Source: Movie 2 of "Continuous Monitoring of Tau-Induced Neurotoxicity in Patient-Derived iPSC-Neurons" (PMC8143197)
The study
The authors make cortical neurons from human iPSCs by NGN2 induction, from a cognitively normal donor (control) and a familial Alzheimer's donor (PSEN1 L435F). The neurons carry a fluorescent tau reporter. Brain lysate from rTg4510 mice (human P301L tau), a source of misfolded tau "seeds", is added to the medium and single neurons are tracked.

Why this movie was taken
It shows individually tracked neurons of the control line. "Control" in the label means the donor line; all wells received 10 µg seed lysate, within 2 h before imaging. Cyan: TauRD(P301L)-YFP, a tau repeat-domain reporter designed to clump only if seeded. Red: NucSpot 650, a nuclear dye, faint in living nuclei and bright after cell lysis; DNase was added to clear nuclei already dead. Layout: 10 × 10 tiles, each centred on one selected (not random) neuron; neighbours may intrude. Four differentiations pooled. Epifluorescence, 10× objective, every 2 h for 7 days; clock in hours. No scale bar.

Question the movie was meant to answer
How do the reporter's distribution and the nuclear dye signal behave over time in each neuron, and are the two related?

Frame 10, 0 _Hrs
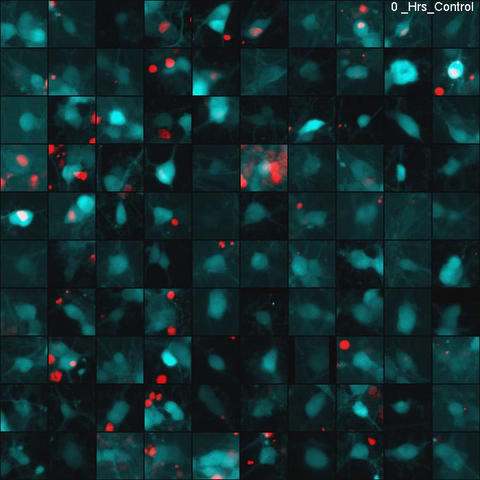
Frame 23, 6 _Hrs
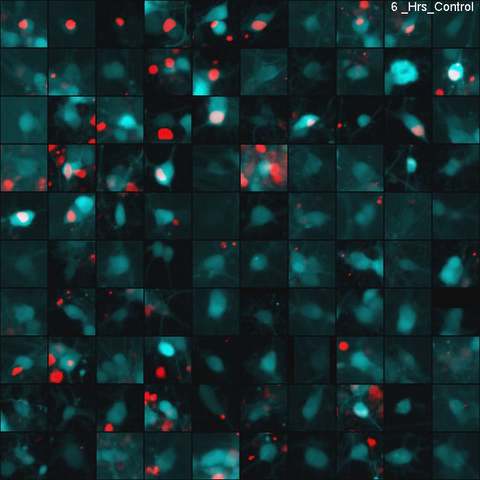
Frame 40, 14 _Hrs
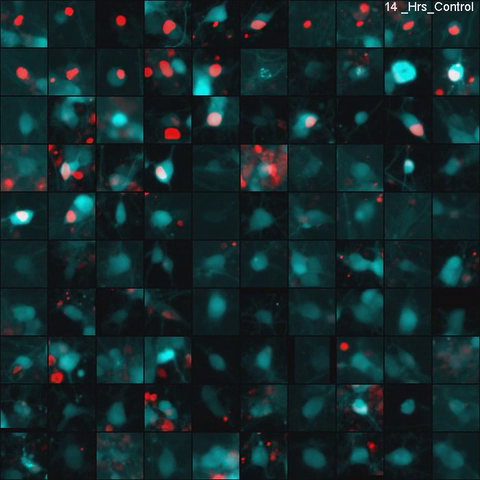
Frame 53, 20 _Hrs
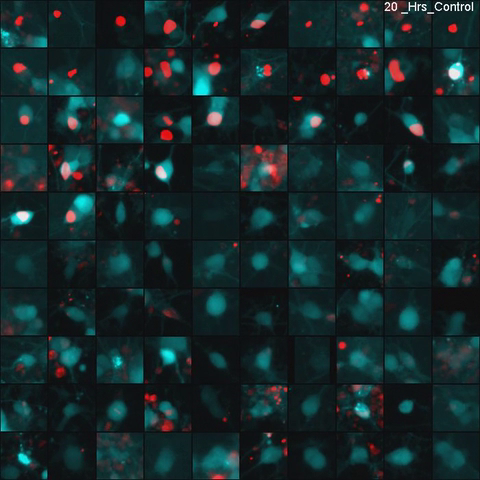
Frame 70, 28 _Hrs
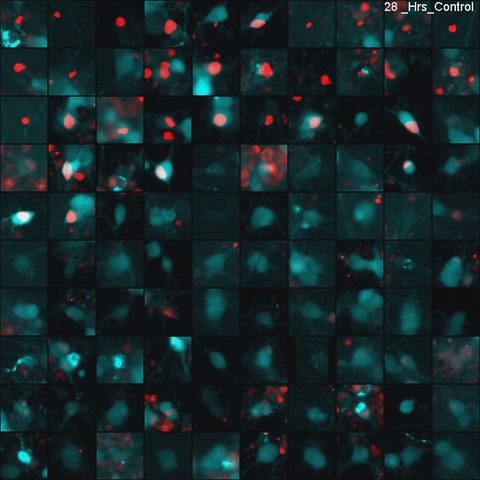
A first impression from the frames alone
A nuclear-stained but reporter-retaining state lasts about 20-50 h before sudden emptying. Frames show nuclei NucSpot-bright at 0-8 h inside somata that keep shape, neurites and diffuse tau-YFP. The reporter leaves only later: by 28 h in row 2 tile 10, 38-42 h in row 4 tile 4, 42-46 h in row 3 tile 9, and 52-56 h in row 5 tile 1. NucSpot is expected to mark lysis, so this plateau is unexplained. Inference: the membrane may pass the small dye but hold protein, or the nuclei may be unusually stainable, or the cells may be dead but sealed. Tile order seems to follow the dye in some of these cells and reporter loss in others, so time of death may be ambiguous by a day or more.

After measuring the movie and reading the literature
Bright nuclear dye long before neurons empty
In 10 of the 100 control-line neurons shown dying, the nucleus was already bright with the dye meant to flag death, yet the cell kept its shape and its tau reporter for another 26 to 54 hours before suddenly emptying.

First, the limits. Nothing here tests whether these cells were alive or why they stained: there is no viability marker, no unseeded well and no surviving cell in the movies. What follows is timing.

A bright NucSpot nucleus is meant to mark a neuron that has just lysed. Most tracked neurons fit: red appears along the death-ordered diagonal. In 10 of 100 tiles it does not. Their nuclei are bright by 0-6 h, yet the soma keeps its outline and diffuse tau reporter for 26-54 h (median 36 h), then loses it, mostly within one sampled step; 6 of 10 first round up or balloon. A blind rule finds 14 tiles, 9 of them mine. The first reader's cells and times are right.

The stained nucleus probably belongs to the same cell. Its area roughly halves around emptying in 10 of 10 (median 0.54, against 0.96 at sham times). This is not decisive: nuclei go on shrinking, a permutation across cells gives p=0.11, and an earlier detector failed (p=0.70). Bleed-through is excluded by bright reporter cells without red nuclei.

The simplest reading is unusually strong dye uptake by a still-sealed, probably living neuron. The dye had been present for four hours and lightly stains living nuclei; staining precedes aggregation. All 100 PSEN1 tiles were also inspected. One cell there, row 9 tile 9, had a bright nucleus from about 9 h but began and enlarged an aggregate from about 54 h, its nucleus shrinking only near 135 h; another, row 8 tile 4, brightened briefly at 36 h and gave its lasting flash near 135 h. So bright red need not mean lysed. But no PSEN1 cell clearly repeats the sudden emptying, and Movie 1 has none. Small lesions that pass dye but not protein remain possible; such a stage is described elsewhere over hours. DNase exclusion would fit, but nuclear collapse would look the same.

Death timing looks ambiguous: by tile order, 2 of 10 seem scored near dye onset and 5 near emptying. This is interpolated, with errors of several hours, and actual scores were unavailable. I did not test whether it affects the survival curves.

All six figures were viewed; none shows this state and the text read does not mention it. That markers disagree on neuronal death time is known. What is left is a modest, method-relevant case in 10 neurons.

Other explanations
1) Small lesions passing dye but holding protein, cell already committed (about 25%). For: dye uptake, ballooning and lysis are separable steps (PMC10987646); balloon in 6 of 10. Against: a permeant dye needs no pore; the plateau is 26-54 h; shape persists.
2) Dead but sealed cell (about 8%). For: dead neurons can stay fluorescent (EGFP half-life 20.7 h). Against: reporter steady or rising; late shape change; growing aggregate in Movie 3 cell 9,9.
3) A different dead cell above or below (about 5% for the group; more possible in 1,4, 2,5, 5,2). Against: area falls around the soma's emptying in 10 of 10, within the limits of that test; red moves with the soma.
4) Bleed-through, saturation, repeated frames (<2%). Against: 2,9 and 3,3; distinct time points.
5) Dye or light harming strongly stained cells: a possible cause of death compatible with the best explanation; SiR-Hoechst causes DNA damage (PMC5962532, abstract only). Untested here.

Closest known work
Nearest: PMC8421388 (opened), GEDI in neurons: its death signal often precedes PI, EthD1, human calls and loss of fluorescence, and dead neurons stay fluorescent. Same: death time depends on the marker. Left as new: a permeant nuclear dye bright for 26-54 h in 10 neurons before sudden reporter loss.
PMC10987646 (opened): ferroptosis/NINJ1; dye uptake, ballooning and lysis separable, over hours, impermeant dyes, non-neuronal cells.
PMC9449453 (opened): nuclear morphology as a neuron death signal; no such plateau in passages read.
PMC3599614 (opened): permeant nuclear dyes in living neurons over 6 h, SYTO 13 toxic.
PMC5962532 (abstract only): SiR-Hoechst DNA damage.

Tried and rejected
Largest-drop change-point for nuclear area: no alignment with emptying (median gap 20 h, p=0.70). I replaced it, after seeing it fail, by a fixed-window ratio with sham times; its own cross-cell permutation is p=0.11, so the coupling is suggestive.
Comparison of nuclear decay with ordinary deaths was made unusable by tracking failures in 4,2 and 4,4.
Batch: 7 of 10 plateau tiles have dark background against 49 of 100 overall (Fisher p=0.20); a poor proxy, so a batch effect is not excluded.
Reporter at 0 h is brighter in plateau tiles (149 vs 99, p=0.015): real or visibility bias.
A shared dye-loading step at about 4 h: pooled bystander red shows none, but 3,4 brightens then and 7 of my 10 become bright at 4-6 h; left open.
Automatic rule in Movie 3 gave 9 tiles, mostly crowded neighbours by eye.

